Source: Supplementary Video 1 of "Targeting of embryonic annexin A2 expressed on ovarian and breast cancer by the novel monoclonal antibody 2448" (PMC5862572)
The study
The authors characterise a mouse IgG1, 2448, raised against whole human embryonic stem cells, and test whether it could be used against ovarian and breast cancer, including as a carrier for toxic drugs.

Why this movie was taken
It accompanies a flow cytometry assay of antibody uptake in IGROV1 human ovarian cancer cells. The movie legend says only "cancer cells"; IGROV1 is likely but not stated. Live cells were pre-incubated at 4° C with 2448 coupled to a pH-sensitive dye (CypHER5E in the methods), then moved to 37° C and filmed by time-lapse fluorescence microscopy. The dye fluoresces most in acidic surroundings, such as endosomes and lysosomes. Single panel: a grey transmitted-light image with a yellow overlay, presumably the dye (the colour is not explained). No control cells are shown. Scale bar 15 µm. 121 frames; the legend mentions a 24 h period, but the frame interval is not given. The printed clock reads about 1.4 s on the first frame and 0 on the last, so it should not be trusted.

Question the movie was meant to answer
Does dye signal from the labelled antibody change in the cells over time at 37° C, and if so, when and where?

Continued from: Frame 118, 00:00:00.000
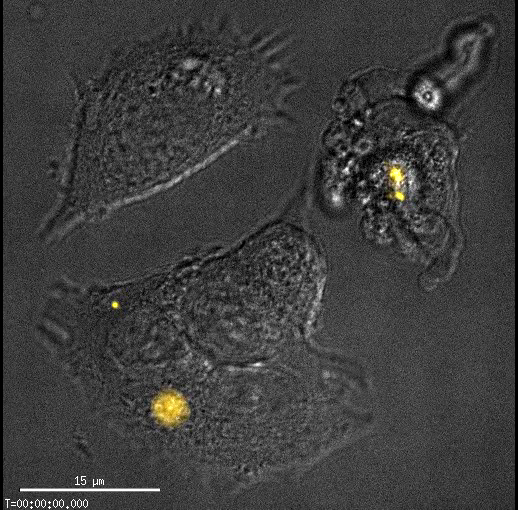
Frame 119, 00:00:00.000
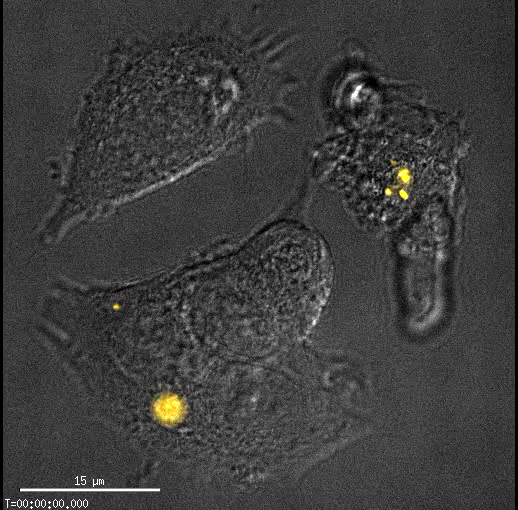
The granule-rich cell's acidified antibody resolves into three sharp CypHER5E bodies, plus a trace, all within about 3 µm among its central granules. This supports several separate endolysosomes over one or two large stores. The third body lies about 1.5 µm from its nearest neighbour; it could have split from a cluster, moved in or come into focus, so it isn't proof of new uptake.

The cell's cortex meanwhile yields on the opposite side. Its top outer process is gone, and a thick, blunt lobe over 10 µm long now extends from below. Granules fill the lobe's base but thin out toward its tip, suggesting pressure drives cytosol ahead of organelles. Another refractile lobe crowns the side nearest the upper cell, and the tether to the middle cell holds.

The overlapping cell bulges into a smoother dome with arcs around a granular patch, so its tension has probably risen again. The refractile patch over the upper cell changes to a crescent and carries no dye signal, whether it is regrouping organelles or a loose particle. The lower cell's store, slightly narrower, and the middle cell's dimmer speck stay put, with no clear new accumulation.

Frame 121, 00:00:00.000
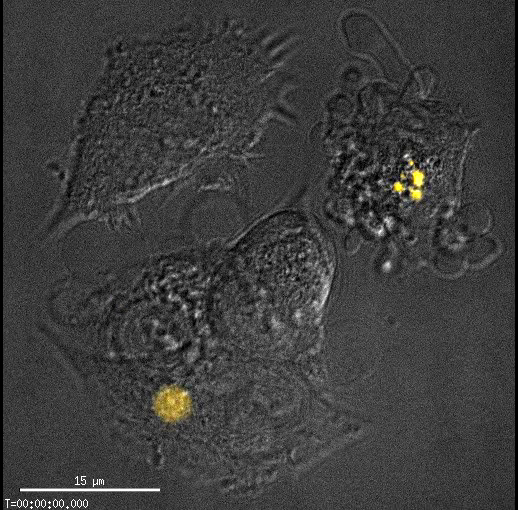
The cells end with surface remodelling spreading beyond the granule-rich cell. The middle cell keeps its smooth, flat margin until the final step, then draws up into a bumpy dome, while faint clear bulges 6–7 µm wide appear along its outer margin, in the gap facing the upper cell and beside the overlapping cell. Those touching the middle and overlapping cells are probably their own blebs. The upper cell's taut edge also turns ragged, and the refractile patch over it disappears. This near-simultaneous change suggests shared stress, perhaps phototoxicity, although nothing here reports its cause.

The granule-rich cell's lower lobe folds into a loop, then gives way to round blebs as a clear protrusion rises from its top. Its tether is no longer clear. Its three CypHER5E bodies shift outward together by 1–1.5 µm, with small points beside them, supporting clustered endolysosomes.

The middle cell's speck dims, then vanishes, probably displaced from focus; the lower cell's store dims and softens. Overall, dye appears in a few late, lasting stores, consistent with uptake, but without controls not proof of antibody-specific entry.

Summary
Live cancer cells, probably IGROV1, warmed from 4 °C carry surface-bound antibody. Endocytosis should deliver it to endosomes and lysosomes, where proton pumps acidify the lumen and CypHER5E brightens. The printed clock advances a steady 2 minutes per frame to 3:00, then reads zero for the last 30 frames, so event order is firmer than absolute time. Up to 1:44 the cells showed only a fading patch and faint specks, while the cluster loosened and the granule-rich cell pulled back until only fine fibres linked it to its neighbours (by 1:26). The upper cell gained a bright body at 1:46, the granule-rich cell a faint patch at 2:04 and two spots at 2:08, the middle cell a peripheral speck at 2:30 and the lower cell a store from 3:00. The granule-rich cell alternated between blebbing and spreading, flattening fully by 2:56, then blebbed almost continuously late in the movie. Its signal often blurred, vanished and returned as it changed shape. By the end, it held clustered bodies and the lower cell one large store, while the upper and middle cells had lost detectable signal.

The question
Partly answered. Dye signal does increase: it is nearly absent at the start, appears in the second hour by the printed clock, and is strongest in the granule-rich and lower cells afterwards. The rise does not continue. Total signal peaks around frames 95–100, about ten frames after the lower store appears, and later stays lower; the lower store's own signal roughly levels off after its first six frames, while the granule-rich cell's falls to almost nothing and partly returns. The 2:10, 2:56 and later frames show discrete bodies, not a surface outline, with the granule-rich cell's among its granules. That fits antibody reaching late endosomes or lysosomes. Focus changes make individual onsets and losses uncertain, and the upper cell's isolated body and middle cell's speck could be aggregates. In human embryonic stem cells, a chimeric form of this antibody carrying another acid-sensitive dye was reported inside cells from 18 h (PMC6790577), so the timing here should not be generalised. Without control antibody, an organelle marker or a trusted clock, the movie cannot prove specificity, compartment identity or uptake rate.

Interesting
1. The granule-rich cell recovers from violent blebbing, re-spreading with a nucleus-like outline by 2:56, then blebs again. Its cortex may repeatedly detach and re-anchor under stress rather than follow committed apoptosis. The cycling is clear; its cause is not. Actin and myosin reporters, a caspase sensor, ROCK inhibition and lower light doses would test this.

2. The lower cell keeps one nearly stationary, mottled store, usually 3–4 µm wide, whose total signal changes little while its sharpness varies, as expected of focus changes. The granule-rich cell has several mobile bodies. The store could be a tight endolysosome cluster, one swollen compartment or an aggregate; I have low confidence in choosing. Three-dimensional imaging with LAMP1 and surface-signal quenching would separate them.

3. Cells lose contacts early, and several reshape together at the end. Chilling, light or antibody binding could weaken adhesion and the cortex. Contact loss is clear, but an antibody effect is only a guess. Isotype-antibody, unchilled and unilluminated controls, with cadherin imaging, would test it.

